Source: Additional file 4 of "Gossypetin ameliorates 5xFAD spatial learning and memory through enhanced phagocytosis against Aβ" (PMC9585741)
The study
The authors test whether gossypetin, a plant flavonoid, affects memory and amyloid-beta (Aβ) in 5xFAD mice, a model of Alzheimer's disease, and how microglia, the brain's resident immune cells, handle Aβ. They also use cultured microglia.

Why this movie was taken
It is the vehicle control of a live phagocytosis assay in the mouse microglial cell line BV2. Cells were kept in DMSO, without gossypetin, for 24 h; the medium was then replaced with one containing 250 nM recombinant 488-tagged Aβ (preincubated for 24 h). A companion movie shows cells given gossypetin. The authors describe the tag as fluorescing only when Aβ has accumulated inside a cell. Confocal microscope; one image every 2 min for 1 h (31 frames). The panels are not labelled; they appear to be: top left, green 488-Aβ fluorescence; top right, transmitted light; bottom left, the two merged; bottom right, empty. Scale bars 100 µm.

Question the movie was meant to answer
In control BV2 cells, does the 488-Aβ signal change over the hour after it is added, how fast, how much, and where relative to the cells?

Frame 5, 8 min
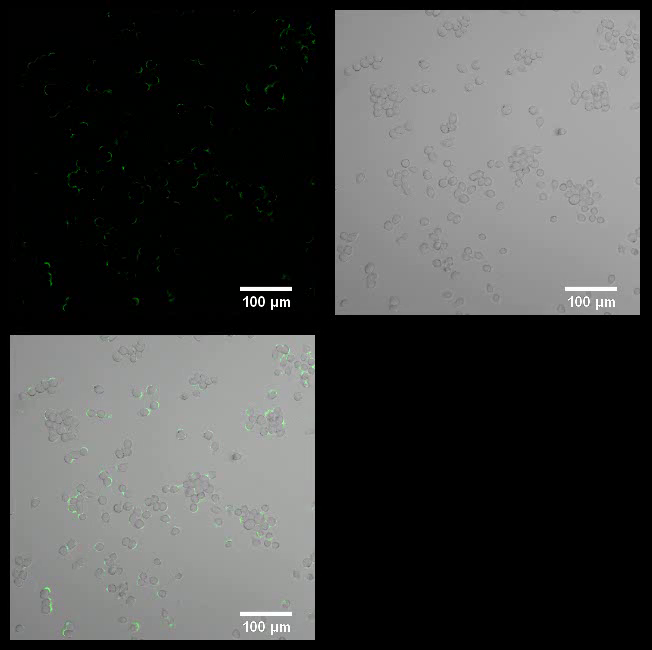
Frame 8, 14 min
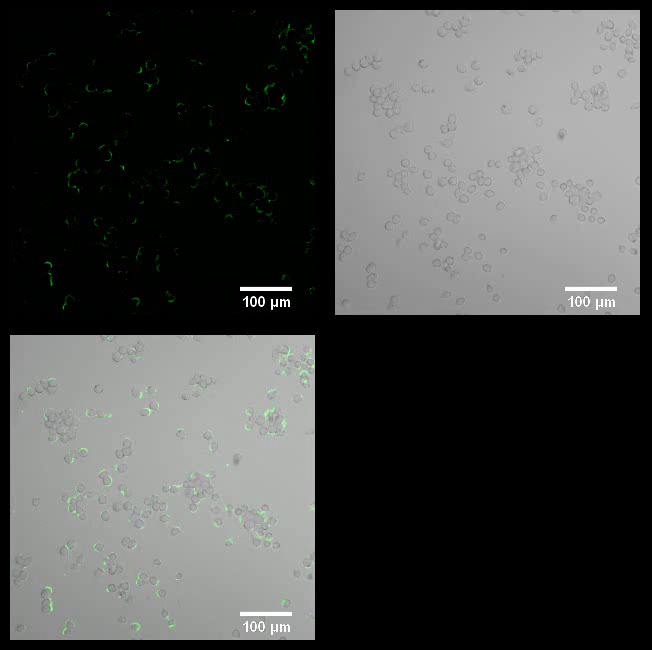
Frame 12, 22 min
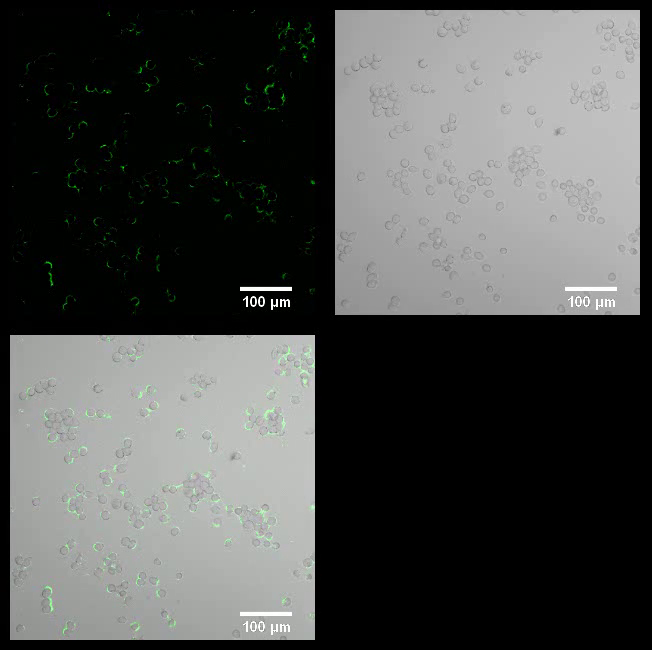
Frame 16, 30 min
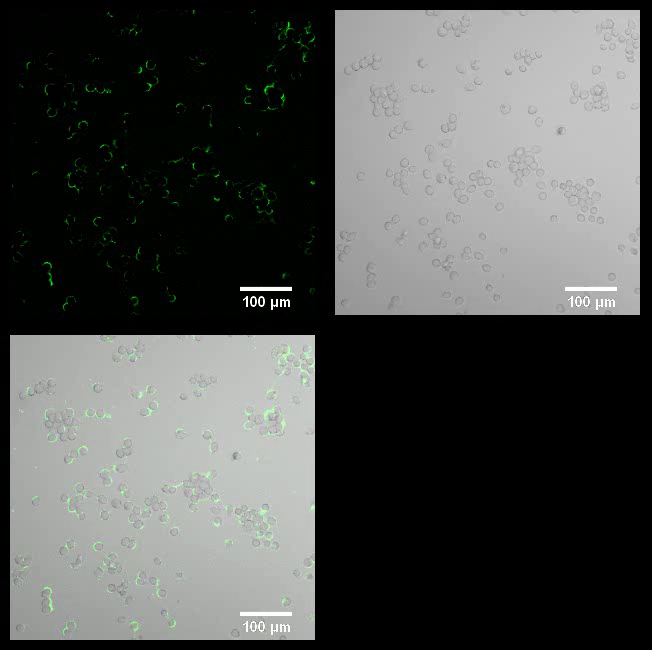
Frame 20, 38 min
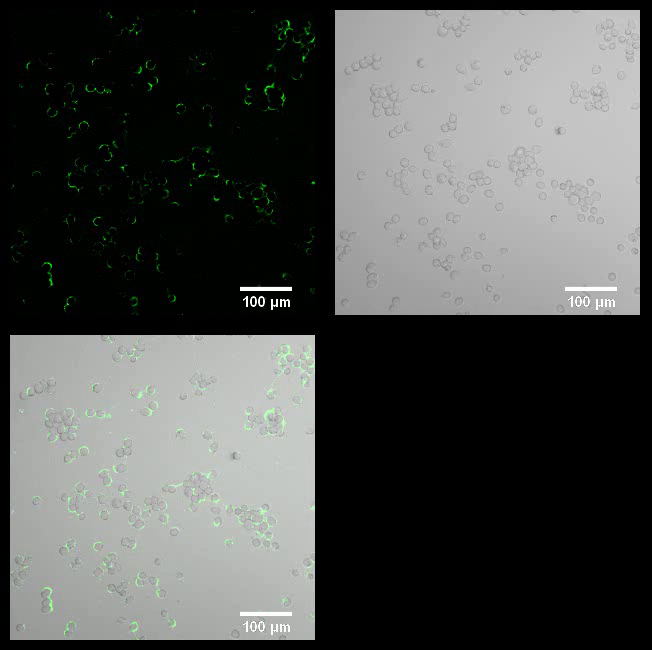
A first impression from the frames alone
488-bright particle drifts freely through the medium, apparently shining outside any cell. Seen: a small 488-bright particle lies next to the dark body from 10 min, passes it by about 22 min, and a similar particle crosses cell-free medium at 40-44 min, about as bright as many cell rims. Background: the tag is described as fluorescing only after intracellular accumulation. Inference: if the particle is labelled Aβ, the tag shines in extracellular aggregates and fluorescence does not prove internalisation. It could instead be autofluorescent debris or a shed vesicle carrying internalised Aβ, and the two sightings may be different particles.

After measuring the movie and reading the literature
A glowing speck drifts outside any resolved cell
In a test where labelled amyloid is said to glow only inside cells, one green speck drifted about 180 micrometres through fluid between the cells; it may be a clump of always-glowing labelled amyloid, but debris was not ruled out.

The tests that would identify this particle cannot be run: there is no movie of labelled Aβ without cells or of cells without Aβ, and no pH test of the tag. What can be settled is whether the particle exists and where it is.

It exists. The assay rests on the statement that 488-Aβ fluoresces only inside a cell. In the control movie one green particle is followed through 19 detections between 10 and 48 min, against a maximum of 5 with frame order shuffled. The first reader's two sightings are the same particle. It travels 180 µm while the cell field stays within 0.1 pixel, with more directed motion than diffusion, as slow flow would give. In all 19 frames it lies at least 14 µm outside the nearest detected cell edge. The gossypetin movie has one comparable track of 12 detections; its four shorter ones are within chance.

Two measurements weaken the first account. The particle is brighter than the median cell's peak in only 6 of 19 frames. It also carries a faint transmitted-light shadow in frames 14-17, and its position is unusually dark in 7 of 19 frames. A scattering aggregate could do that, but so could debris.

The reading I favour, at about 55%, is an aggregate of Aβ carrying an always-on dye: the peptide was preincubated for 24 h and stayed in the medium. Debris is about 30% and shed cell material about 14%. As indirect support, 81 of 100 cells with signal at 60 min are brighter at the edge than the centre, against about a third of shifted control circles. Ten of 100 are not, and thin cytoplasm could mimic surface label, so this does not show that the peptide is outside.

The consequence is narrow. One unidentified particle does not disprove the authors' statement about the tag; it is a reason to ask for a wash, quench or cell-free control before live fluorescent area is called internalised Aβ. The fixed-cell result is separate: Fig. 4E shows puncta in washed primary microglia, reduced by cytochalasin D. Fig. S7, which plots the live BV2 curve, could not be opened; I read only its legend.

The limitation is already in print. PMC8372545 states that Aβ with pH-insensitive dyes stays fluorescent outside cells and that stuck and internalised peptide are hard to separate live; PMC11710528 reports surface adhesion and later internalisation in BV2. What is left is a single example in this paper's own movie.

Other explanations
1) Autofluorescent or dye-coated debris or dead-cell fragment, about 30%. For: faint transmitted shadow at the particle in frames 14-17, dark body nearby, debris in the companion movie. Against: no resolved body; in the companion, transmitted minima at spots (-1.62) match the cell-free mean (-1.54), though most of those spots are weak. Dye-free wells would decide. 2) Shed vesicle or fragment carrying internalised Aβ, about 14%. For: compatible with the authors' statement. Against: first seen at 10 min, 23 µm from the nearest detected cell edge, no release seen (0 events). Not excluded. 3) Codec or detector artefact, below 1%: checks. 4) Two particles, below 3%: detected in every frame 6-23. Brightness fluctuation from focus is untested: peak and apparent area are anticorrelated (rho -0.56, n = 19), as defocus would give, but a half-maximum threshold near noise gives the same.

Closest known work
Nearest: PMC8372545 (opened, passages): pH-insensitive fluorophore-Aβ shows sustained extracellular fluorescence, and surface-stuck cannot be told from internalised Aβ in live imaging. Same limitation; differs in using a purpose-made pH-sensitive Aβ and not examining this assay. PMC11710528 (opened): BV2 show Aβ-oligomer surface adhesion and internalisation after 2 h; two-colour reporter, no drifting particle. PMC1871596 (opened, passages): dye-labelled Aβ42 binds neuronal cell surfaces within 1 h according to aggregation; neurons, TMR. PMC3323903 (opened, passages): HiLyte-488 Aβ40 still forms fibrils; weeks at micromolar dose, and the dye in this movie is not named. Left as new: only this one example in this paper's movie.

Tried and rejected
Green-minus-red/blue excess in the merge missed even the visible particle; replaced by merged luminance. First loose detection gave hundreds of cell-rim hits and was discarded. Weak-spot counts in the companion (about 2 to 44 per frame) not used: most cannot be told from codec noise. My first statement that no transmitted body accompanies the particle was withdrawn after a check. Comparison with all rim pixels was replaced by per-cell peaks. Ghosts, field drift and duplicate frames rejected.

